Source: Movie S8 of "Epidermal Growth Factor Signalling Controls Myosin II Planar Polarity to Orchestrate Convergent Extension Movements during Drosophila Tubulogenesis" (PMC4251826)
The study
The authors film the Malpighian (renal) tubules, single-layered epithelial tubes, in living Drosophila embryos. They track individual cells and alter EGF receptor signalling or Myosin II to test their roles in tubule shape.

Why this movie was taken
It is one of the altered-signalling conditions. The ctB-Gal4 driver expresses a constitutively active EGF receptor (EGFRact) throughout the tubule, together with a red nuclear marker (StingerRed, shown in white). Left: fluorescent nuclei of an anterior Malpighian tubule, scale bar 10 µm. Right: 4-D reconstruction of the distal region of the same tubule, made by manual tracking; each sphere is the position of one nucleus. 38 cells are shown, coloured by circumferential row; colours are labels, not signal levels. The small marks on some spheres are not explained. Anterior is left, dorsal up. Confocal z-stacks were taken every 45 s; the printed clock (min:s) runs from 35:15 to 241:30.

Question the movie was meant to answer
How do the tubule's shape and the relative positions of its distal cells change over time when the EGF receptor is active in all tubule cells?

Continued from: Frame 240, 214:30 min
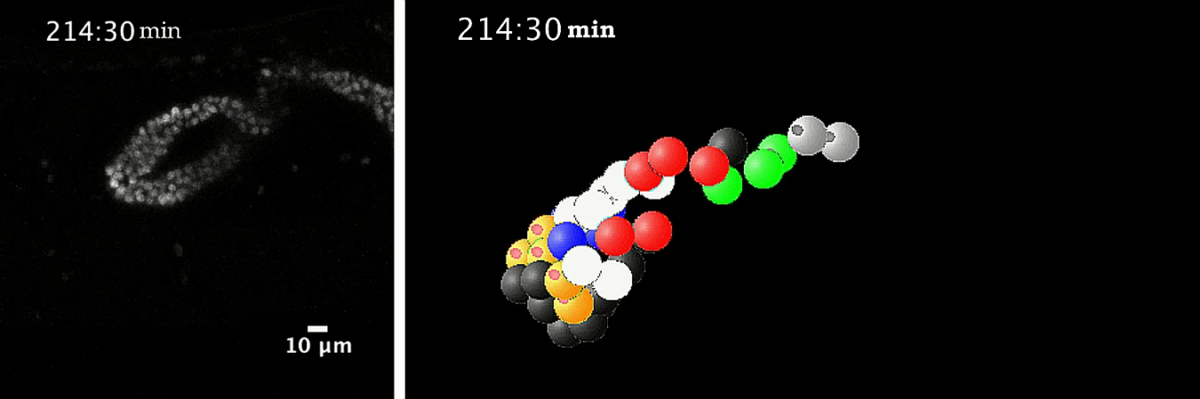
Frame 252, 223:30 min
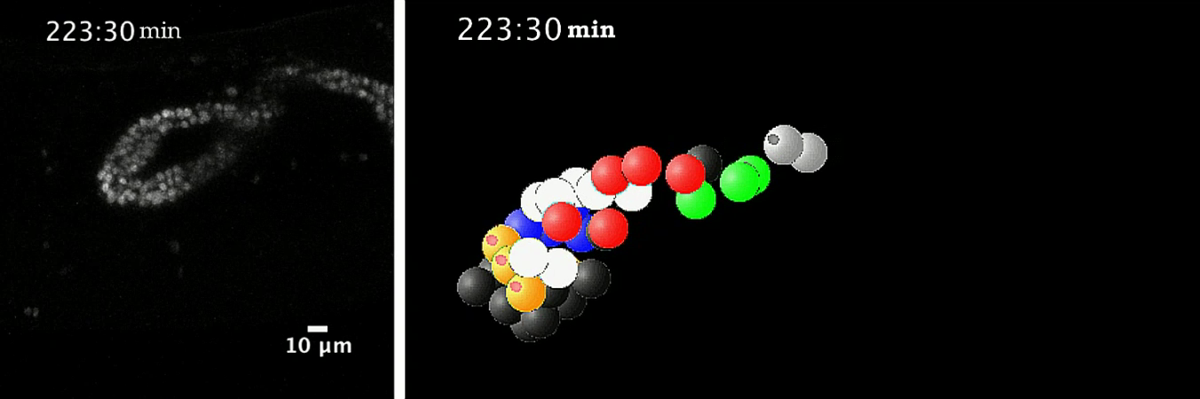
The tubule keeps advancing anteriorly, but more slowly, by about 4-5 µm in 9 min, and its tilt now partly reverses. The posterior arm sinks by about 2 µm as the ventral edge of the broad end rises slightly. The tracked group is therefore a little shorter dorsoventrally but only a few percent longer along the body axis, mainly a change of posture. The untracked distal end has now swung out to point posteriorly, so the dorsal limb runs on as a nearly straight line.

In the broad end, near-face cells of three rows slide about 2 µm farther anteriorly than the group. As they move, a middle-row cell emerges behind them, while the marked cells go from a patch to an apparent single file by 223 min. A file could mean convergence, but these cells disappear by lining up in depth while the near face turns, so rolling explains it more simply.

Two cells of the arm-base row slide over the row beyond and separate along it, so the original order is no longer kept on the near face. Either the face shears as it rolls or cells are mixing between rows. A small gap also reopens before the last two tracked cells. Cells with uniformly active receptor thus do change neighbours in view, but side-on views hide part of the circumference and leave intercalation unproven.

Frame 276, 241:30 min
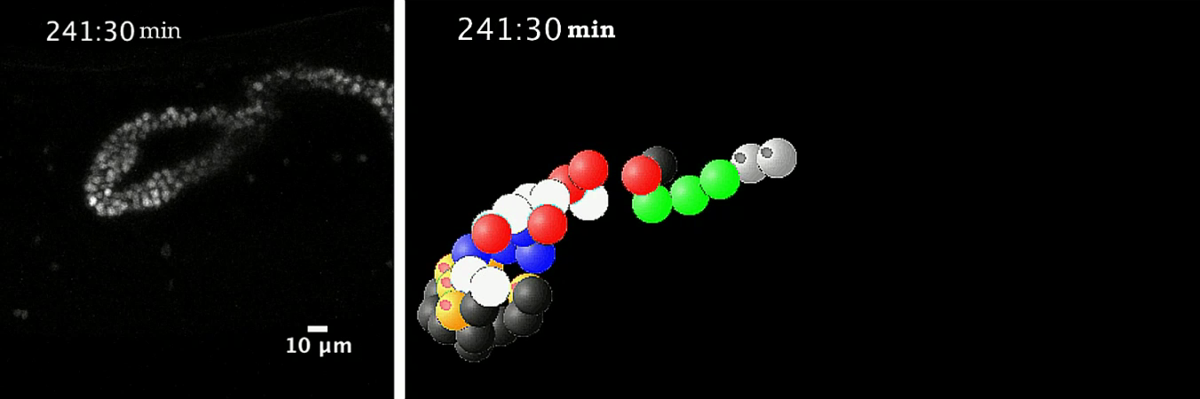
The tubule ends the movie still looped and broad at its leading bend, creeping anteriorly at about 0.4 µm per minute, slower than its earlier advance. The bulge moves about 7 µm and the posterior end about 5-6 µm, so the tracked group gains only a few percent along the body axis as it sinks ventrally. The dorsal limb is slender, only two or three nuclei across in view.

In the arm, one row spreads into a file of three cells and the last two cells sink to meet it, closing the reopened gap only in the last minutes, while a small gap widens at the arm's base. This is local stretching, turning or intercalation. In the broad end, cells separate around a small opening on the near face, and another marked cell appears on the posterior side. The marked row therefore still reaches around the bend, which supports turning over convergence for its single-file appearance on the near face. Cells of the arm-base row remain spread over the two rows beyond them.

Over 206 min, cells with uniformly active receptor moved, jostled and changed some neighbours, and the arm thinned into files while the bend stayed crowded. Activity everywhere thus permits uneven elongation. Cells may need a localised EGF cue to orient Myosin II and spread it evenly, though altered division or fate could contribute.

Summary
Malpighian tubules lengthen by cell rearrangement (PMC2941037). A localised EGF signal is proposed to polarise Myosin II and orient the intercalation. Here the receptor is active in every cell.

From 35 to about 71 min the short, stout tubule holds its place while neighbouring cells jostle. It then drifts anteriorly, and by 119 min bends and probably rolls. From 119 to 186 min the bend leads, the distal arm behind it lengthens and thins, and the tubule's distal end curls ventrally. The tubule advances at about 1 µm per minute from 186 to 214 min with little change in length, while the curled end swings out to point posteriorly by 223 min, then slows to 0.4 µm per minute. The bend travels roughly 110 µm in all.

The tracked group's span along the body axis almost doubles, from about 38 to 74 µm, partly by unfolding. Its length followed through the rows also rises about 1.8-fold, so much of the gain is real. The rows nearest its distal end become files. From about 181 min cells of the arm-base row lie between and then over neighbouring rows, while the leading bend stays crowded.

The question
With the receptor active throughout, the tubule changes from a stout hook (35:15) to a longer loop with slimmer limbs (174:00 to 241:30). Distal cells rearrange unevenly. Rows in the arm go from side-by-side clusters to single files (35:15 against 202:30 and 241:30), while cells at the leading bend stay packed. Some extension and probably some intercalation therefore occur, but unevenly across the group.

The movie answers the descriptive question, with posture, rolling and hidden cells limiting width and neighbour counts. In the paper's unperturbed reconstruction (Movie S2), the tracked group's outline lengthens about fourfold in 197 min, against about 1.9-fold here in 206 min. The groups are single examples with different cells tracked, so this suggests, without measuring precisely, that elongation is reduced. It fits a need for localised EGF signalling but shows neither that nor Myosin polarity.

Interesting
1. Cells form files in the arm but stay crowded at the bend (174:00 to 241:30). The unperturbed tubule in Movie S2 also thins first in its distal arm, so here this part of the pattern may be partly preserved. Residual polarity or local pulling could explain it. I am fairly sure of the difference, unsure of its cause. Myosin-GFP imaging, neighbour maps on the unrolled tube surface and laser cuts across the arm would separate them.

2. The distal end curls ventrally between about 138 and 177 min and then straightens posteriorly by 223 min. In Movie S2 it stays extended throughout. In other work, tip cells anchor on alary muscles and hold the distal end as the tubule moves forward (PMC3898071). Anchorage may be late or weak here, but neither tip cell nor muscle is marked. Labelling both in EGFRact embryos would test this.

3. The bend advances far despite disturbed EGF signalling, so forward movement may be partly independent of ordered intercalation. Displacement is clear; independence is a guess. In other work, BMP cues and haemocyte-deposited collagen guide anterior tubules (PMC2941037). Blocking these in EGFRact embryos, beside control movies, would test their role. Many more nuclei also become visible by 241:30; division, tissue entering view or turning could each explain that, and nuclear counts with a mitotic marker would tell.

